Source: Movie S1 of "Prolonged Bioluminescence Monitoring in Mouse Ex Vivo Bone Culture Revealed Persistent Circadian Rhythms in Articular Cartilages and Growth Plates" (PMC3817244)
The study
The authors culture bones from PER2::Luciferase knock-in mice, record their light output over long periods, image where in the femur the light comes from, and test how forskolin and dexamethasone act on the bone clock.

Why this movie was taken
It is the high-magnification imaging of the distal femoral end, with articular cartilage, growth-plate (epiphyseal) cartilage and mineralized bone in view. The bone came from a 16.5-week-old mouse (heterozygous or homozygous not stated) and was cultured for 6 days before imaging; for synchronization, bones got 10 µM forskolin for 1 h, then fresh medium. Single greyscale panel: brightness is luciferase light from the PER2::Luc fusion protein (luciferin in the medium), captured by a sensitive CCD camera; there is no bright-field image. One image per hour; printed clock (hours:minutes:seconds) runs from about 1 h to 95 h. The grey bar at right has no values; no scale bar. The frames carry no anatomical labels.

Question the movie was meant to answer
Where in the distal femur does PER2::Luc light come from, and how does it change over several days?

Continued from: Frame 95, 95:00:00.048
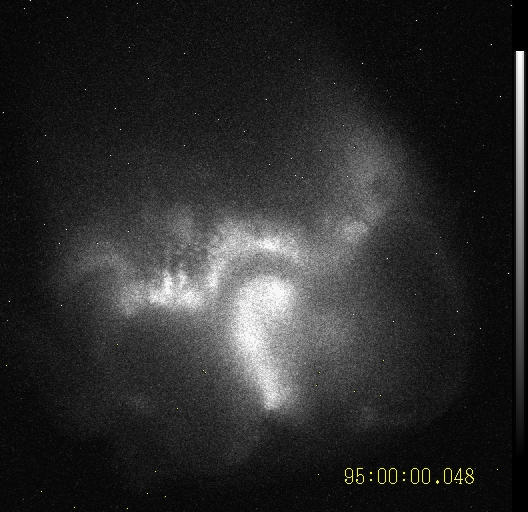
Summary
Living cells in cultured mouse bone make PER2::Luc, so light follows PER2 abundance wherever cells, luciferin, oxygen and light escape allow. In known clocks, CLOCK:BMAL1 drives *Per* and *Cry*, PER:CRY represses that drive, and PER degradation releases it. The movie shows protein levels but not these steps. In other femurs the growth plate without *Bmal1* still glows but has no rhythm (PMC4772627).

Plate PER2 fell from the start to a trough at about 6–8 h, peaked at 21–22 h, then reached lows at about 35–37, 61–62 and 86–88 h, with peaks at 47–49 and 74–75 h. It was rising again at 95 h. After the first, probably forskolin- and medium-affected interval, cycles lasted about 25–27 h, close to the 25.1 h reported for growth plate in fractured femurs (PMC4772627). Repeated recovery without new stimulation strongly supports a clock within the bone. The notch led the plate by about an hour at the first trough and followed it by up to an hour or so later, so their cells remained broadly synchronized. Output sank over days: in the unsaturated patch beside the shaft, the third peak was about a third lower than the first, yet the peak-to-trough ratio fell only from about 2.1 to 1.8. That points more to luciferin use, luciferase wear or cell loss than to lost synchrony, which may contribute. Saturation prevents measuring damping in the plate and notch.

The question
The movie answers the question partly. PER2::Luc light comes mainly from a stepped band, probably growth-plate cartilage, and from tapering tissue in the intercondylar notch. Shaft-side tissue is weaker, and a rim that may be articular cartilage is faintest. The 1 h frame shows this distribution. Frames near 21–22, 47–49 and 74–75 h, set against those near 35–37, 61–62 and 86–88 h, show the daily rhythm, and 95 h shows another rise. That rhythm is clear in plate and notch, equally clear though dimmer beside the shaft, visible for two cycles in a small patch at the condyle's distal tip, and unproven in the rim, where scattered light could explain it. The same authors' whole-femur movie shows an undulating distal band and a bright femoral head cycling while the shaft stays dim. Without bright-field or histology, tissue identities here stay provisional. Dim mineralized bone may lack reporter cells or block their light. Without an untreated bone, forskolin's effect cannot be judged.

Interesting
1. Notch tissue is among the strongest rhythmic sources. It could be cruciate ligament attachment, synovium or cartilage; the first two would mean joint soft tissue has a robust clock. I am confident of the rhythm but not the identity. Dissecting it, recording it alone and sectioning the imaged bone would test this.

2. The hooked spot and parallel shaftward projections outlast neighbouring plate in three later declines, and the spot and the shaftward knot turn about an hour after the arch in most later peaks and troughs. Chondrocytes at a particular stage, or osteoblasts and marrow cells on primary trabeculae, may run later. My confidence is moderate for the lag, because it is no longer than the sampling interval and clipping can mimic one, and low for cell type. Unsaturated, higher-resolution imaging with per-region phase fits and lineage markers would help.

3. The patch at the condyle's distal tip brightens against its surroundings in the first two cycles, then fades into them and does not return, while plate and notch keep cycling. Its cells, possibly articular chondrocytes or attached soft tissue, may be dying, losing synchrony or receiving less substrate. My confidence is moderate for the loss and low for the cause. Adding luciferin, repeating forskolin, staining for viability and imaging single cells would separate these.

